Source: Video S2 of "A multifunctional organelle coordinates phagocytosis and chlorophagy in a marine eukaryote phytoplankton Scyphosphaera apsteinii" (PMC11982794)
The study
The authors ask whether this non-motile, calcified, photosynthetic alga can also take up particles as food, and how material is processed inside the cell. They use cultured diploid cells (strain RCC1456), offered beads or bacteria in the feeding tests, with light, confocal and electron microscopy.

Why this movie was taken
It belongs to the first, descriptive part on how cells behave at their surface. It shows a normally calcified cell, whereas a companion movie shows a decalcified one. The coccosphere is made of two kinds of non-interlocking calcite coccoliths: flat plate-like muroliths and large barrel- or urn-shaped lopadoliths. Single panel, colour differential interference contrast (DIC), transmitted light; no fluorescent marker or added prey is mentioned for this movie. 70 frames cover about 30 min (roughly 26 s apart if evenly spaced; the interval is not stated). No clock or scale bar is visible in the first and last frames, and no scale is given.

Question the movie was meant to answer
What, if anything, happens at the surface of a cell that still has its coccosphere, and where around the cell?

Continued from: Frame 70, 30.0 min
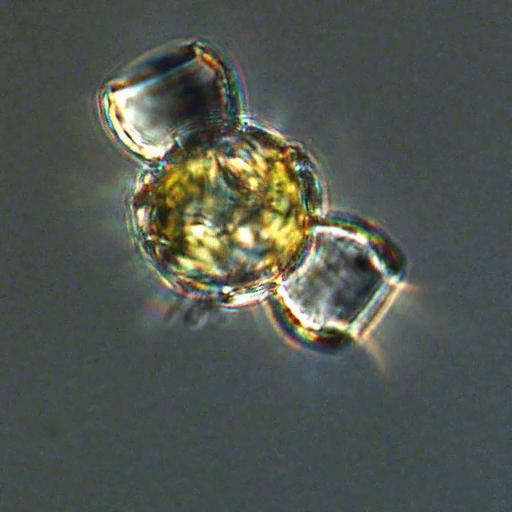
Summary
This *Scyphosphaera* cell sends soft, probably membrane-bound cytoplasm through its coccosphere at one zone and keeps remodelling it there. Thin branches are already out at 0.0 min, and one makes a sharp spike at 0.4 min that is gone within half a minute. The branches become a lobe and tailed pouch by 3.9 min and looped forms by 7.8 min. A side arm grows along the shell from about 5 min and is withdrawn or lost from focus by about 13 min. The cell then makes a stalked crossbar (14.8 min), low loops (17.4 min), a leaf-like sheet (19.6 min), curled arms (20.9 min), a slim lobe (22.6 min), fingers (24.3 min) and a wide row of loops (26.5 min); short lobes remain at 30.0 min.

Large changes within about 26 s at an anchored base suggest one pool of membrane extended and withdrawn, probably by actin. There is no net growth: typical reach beyond the rim falls from about 30% of the cell's width before 14.5 min to about 24% afterwards. If the cell is a typical 17 µm across (PMC11290244), that is roughly 5 and 4 µm. The coccoliths and plastids keep their arrangement apart from rocking of 1–2 degrees and a focus change at 28.3 min. The gaps between non-interlocking coccoliths probably provide the exit.

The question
A calcified cell does extend dynamic processes, which the authors' movie legend calls filopodia extending from between muroliths. Several stages here look more like sheets than fingers. They arise at the indented rim near the base of one lopadolith, in a zone up to about a third of the cell's width, since the lobe's edge often runs from the gap toward the lopadolith's foot. Movement just outside the shell exceeds background only there, both before and after the focus change.

The movie answers clearly that the surface is active; the 0.4, 11.7, 19.6 and 26.5 min frames show it best. It answers "where" only partly, because thin processes well above or below focus would be missed. Living cytoplasm is the best reading, though mucilage is not formally excluded without a label. A few rod-like bodies, possibly bacteria, appear in single frames (3.9, 5.7, 12.6 min) without touching the extension, and nothing is visibly captured, so feeding is not shown.

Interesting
1. The cell keeps its active zone in place for 30 min. The decalcified cell of Video S1 has broad sheets on two separate parts of its margin at once, so the shell may restrict where membrane gets out. A cell pole, perhaps shared with coccolith secretion, is another possibility; in another coccolithophore, coccolith secretion needs actin (PMC5684398). I am confident of the persistence, not of the cause: this is one cell of each kind, imaged differently. Z-stacks of many cells, with actin and new coccoliths labelled, and the same cells followed through decalcification would separate these.

2. The cell alternates between sheets and fingers while its reach slowly declines. This suggests recycled membrane and switching between actin networks and bundles. I am fairly sure of the shape changes, but folding or tilting explains some, and the decline could reflect tilt or stress under illumination. Membrane dye with fast 3D imaging, plus latrunculin or CK-666, would test this.

3. A brown body just inside the murolith next to the active zone is plain until about 10 min, then loses about three quarters of its dark area by 27 min while neighbouring plastids hold still. It could be a pigmented inclusion of the central vacuole being broken down, or one drifting out of focus. The fading is measured before the focus change; its cause is a guess. Confocal stacks of chlorophyll and an acidic-compartment dye in the same cell over time would tell.

